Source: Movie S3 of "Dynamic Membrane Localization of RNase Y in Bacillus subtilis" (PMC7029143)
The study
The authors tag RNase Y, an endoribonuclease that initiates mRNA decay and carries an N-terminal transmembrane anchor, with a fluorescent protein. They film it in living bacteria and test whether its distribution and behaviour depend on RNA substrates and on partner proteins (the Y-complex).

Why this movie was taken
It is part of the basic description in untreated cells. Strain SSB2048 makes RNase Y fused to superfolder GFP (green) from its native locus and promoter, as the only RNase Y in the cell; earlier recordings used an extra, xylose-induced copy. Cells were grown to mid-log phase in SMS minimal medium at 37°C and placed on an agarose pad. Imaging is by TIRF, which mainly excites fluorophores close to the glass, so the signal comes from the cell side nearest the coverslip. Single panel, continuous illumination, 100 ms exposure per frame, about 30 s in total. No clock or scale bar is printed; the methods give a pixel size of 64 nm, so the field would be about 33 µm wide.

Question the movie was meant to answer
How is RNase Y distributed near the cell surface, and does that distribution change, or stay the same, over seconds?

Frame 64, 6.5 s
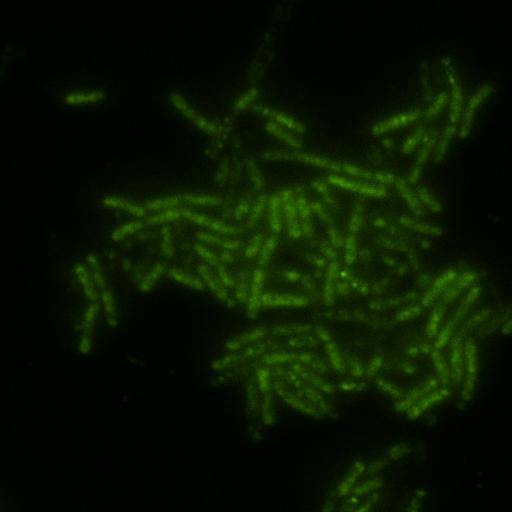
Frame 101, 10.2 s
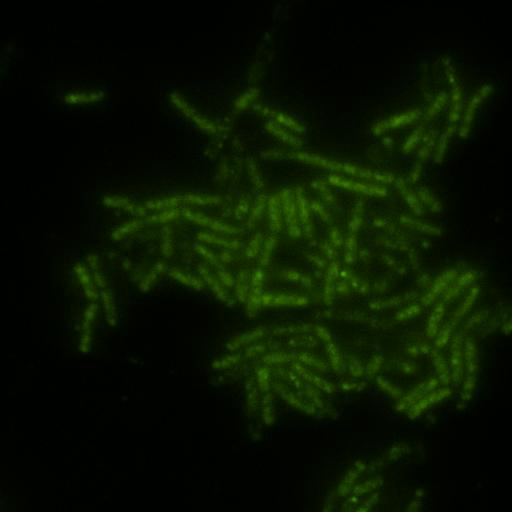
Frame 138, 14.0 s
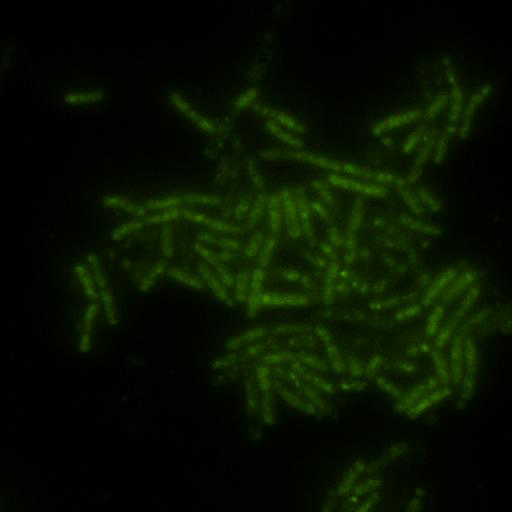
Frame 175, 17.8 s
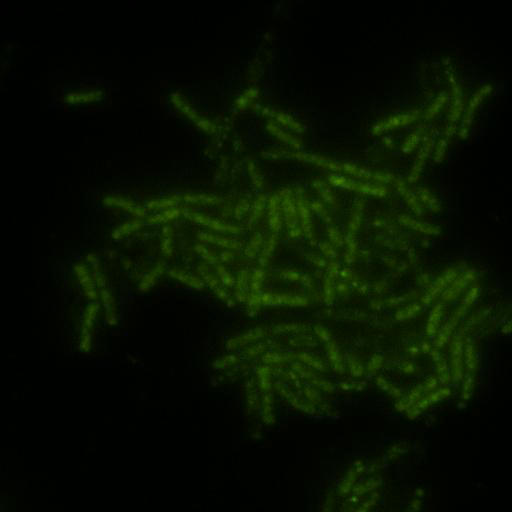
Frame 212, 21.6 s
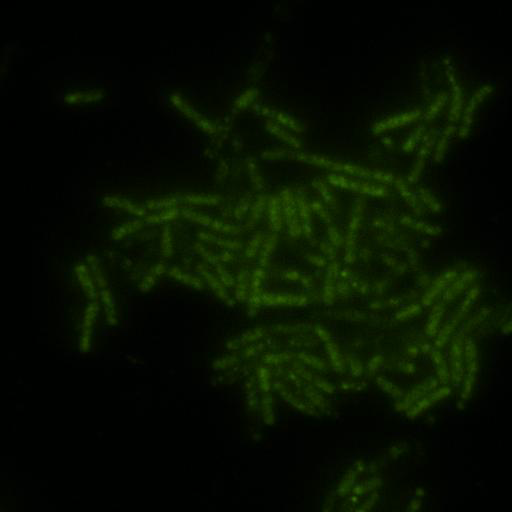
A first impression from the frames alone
A compact RNase Y focus builds slowly at one cell end, lasts about 3 to 4 s and is lost abruptly. Seen: the rod end brightens gradually against a bleaching coat. It is a compact spot at about 11 to 14.5 s, is much weaker by 15.4 to 16.3 s, and does not re-form. Uniform bleaching cannot produce a gain, and the nearby brightest focus declines smoothly, so a field-wide focus change is unlikely. Known: RNase Y foci are described as short-lived, but the background does not describe slow growth followed by sudden loss. Inference: enzyme may be captured on something with a limited lifetime, such as a long transcript, a polysome or a condensate, and be released when that is consumed. An assembly moving along the curved pole into and out of the lit zone would look similar.

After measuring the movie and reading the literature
One RNase Y spot brightens, then fades
An RNA-cutting enzyme gathers in a spot at one end of one bacterium for about 3.6 seconds and then disperses; slow growth followed by sudden loss was not established, and the event looks like a strong example of this enzyme's usual flicker.

Tests that could not be run come first: no epifluorescence was recorded with this TIRF movie and no RNA was imaged, so neither movement out of the lit layer nor capture on a transcript can be decided.

RNase Y sits in the bacterial membrane and gathers in flickering patches. The reader picked one patch at one rod's end and proposed slow growth followed by sudden loss.

The patch is real. At x=378, y=306 the raw signal rises from 64 to about 75 counts while the field bleaches, stays up for about 3.6 s, and falls to about 51. The change is local, not field-wide, and the spot does not re-form.

The asymmetry is not established. Fits centred on the spot give rises of about 0.8-0.9 s and falls of about 1.0-1.2 s, and dividing by the cell's coat makes the rise quicker. A fit one pixel away gives the opposite, 1.16 s up and 0.57 s down, and fits to the average of the two end spots also have a longer rise, with very large errors. What is clear is that the end loses more than the spot gained. The bright reference focus did not decline smoothly either.

Is it special? Of 844 sites, 3 reach this size, itself included. Randomised traces with each site's own spectrum give about 1.3 per movie. A simulation of featureless free diffusion gives none in 15 runs, so some clustering or confinement is needed, which the paper already reports. Among the 30 largest events, 14 fall at least twice as fast as they rise and 9 do the reverse. Over all sites time symmetry holds, with a positive control that was detected; S1, S2 and S4 show no consistent bias. A rare special event is not excluded.

Two neighbouring spots dim together while the cell's middle stays level, so tilt of the end or sliding round the pole remains possible. Substrate capture is untested; focus number rises after transcription arrest, although the authors suggest that constrained foci are RNA-bound.

The source paper describes short-lived foci of fluctuating intensity and plots immobile periods with median 1.3 s and outliers to 5-6 s; a 3.6 s patch fits. RNase E foci in E. coli also come and go over seconds. Only the measured time course of one focus is left as new. I regard this as most likely ordinary, already described behaviour.

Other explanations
(1) Axial motion or tilt of the cell end, or an assembly sliding round the pole out of the lit layer (about 20%). For: two spots 6 px apart fall together (raw r 0.89 in frames 118-175; high-pass r 0.39, control median 0.24, 5-95% 0.07-0.41, so within the control range); the end falls below its earlier level. Against: the middle of the same cell stays level (50.4 -> 49.8). Deciding test, simultaneous epifluorescence, does not exist here.
(2) Capture on a consumed RNA, polysome or condensate (about 10%). For: confined dwell beyond simple free diffusion; the authors propose that constrained foci are RNA-bound. Against: no clear abrupt end, no population asymmetry; focus number rises after rifampin. Deciding test, RNA imaging with the enzyme, does not exist here.
(3) Local focus, illumination or compression artefact (about 5%). The change is local and spans several frames; block coding may sharpen the outline.

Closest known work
Nearest: PMC7029143 (source, most of text and figures read): same strain and movie; short-lived, fluctuating, constrained foci, stays to 5-6 s. Left as new: only a measured rise, dwell and fall of one focus.
PMC4372235 (passages): E. coli RNase E short-lived TIRF foci, massive redistribution within 4 s; disperse on rifampicin, unlike RNase Y.
PMC8546579 (passages): RNase E puncta appear and disappear over seconds and depend on polyribosomes; the reader's mechanism, for another enzyme.
PMC8565344 (passages): RNase Y-mVenus single-molecule dwell times shorten after rifampicin; molecules, not foci.
PMC8945944 (passages): Y-complex protein track along the pole gains intensity, then bleaches in one step.
PMC5030255 (passages): RNase Y at the membrane; no kinetics in the passages read.
Searches 17-19, 32, 33 returned no title or opening on asymmetric growth and collapse of RNase Y foci.

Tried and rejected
Bleaching alone: rejected, raw counts rise. Field-wide focus or illumination change: rejected by maps. Duplicates, saturation, clear keyframe pulses: none found. Common sawtooth: not found, positive control detected. Featureless free diffusion: did not reproduce the event in 15 runs at D 0.002-0.05 um2/s. Slow growth/abrupt loss at this spot: not established rather than rejected, since fits disagree by region. Negative skew in S4 and the first 100 main frames: in S4 gone after cubic detrending. Two-Gaussian fits outside frames 118-168 locked onto other structure and were not used.

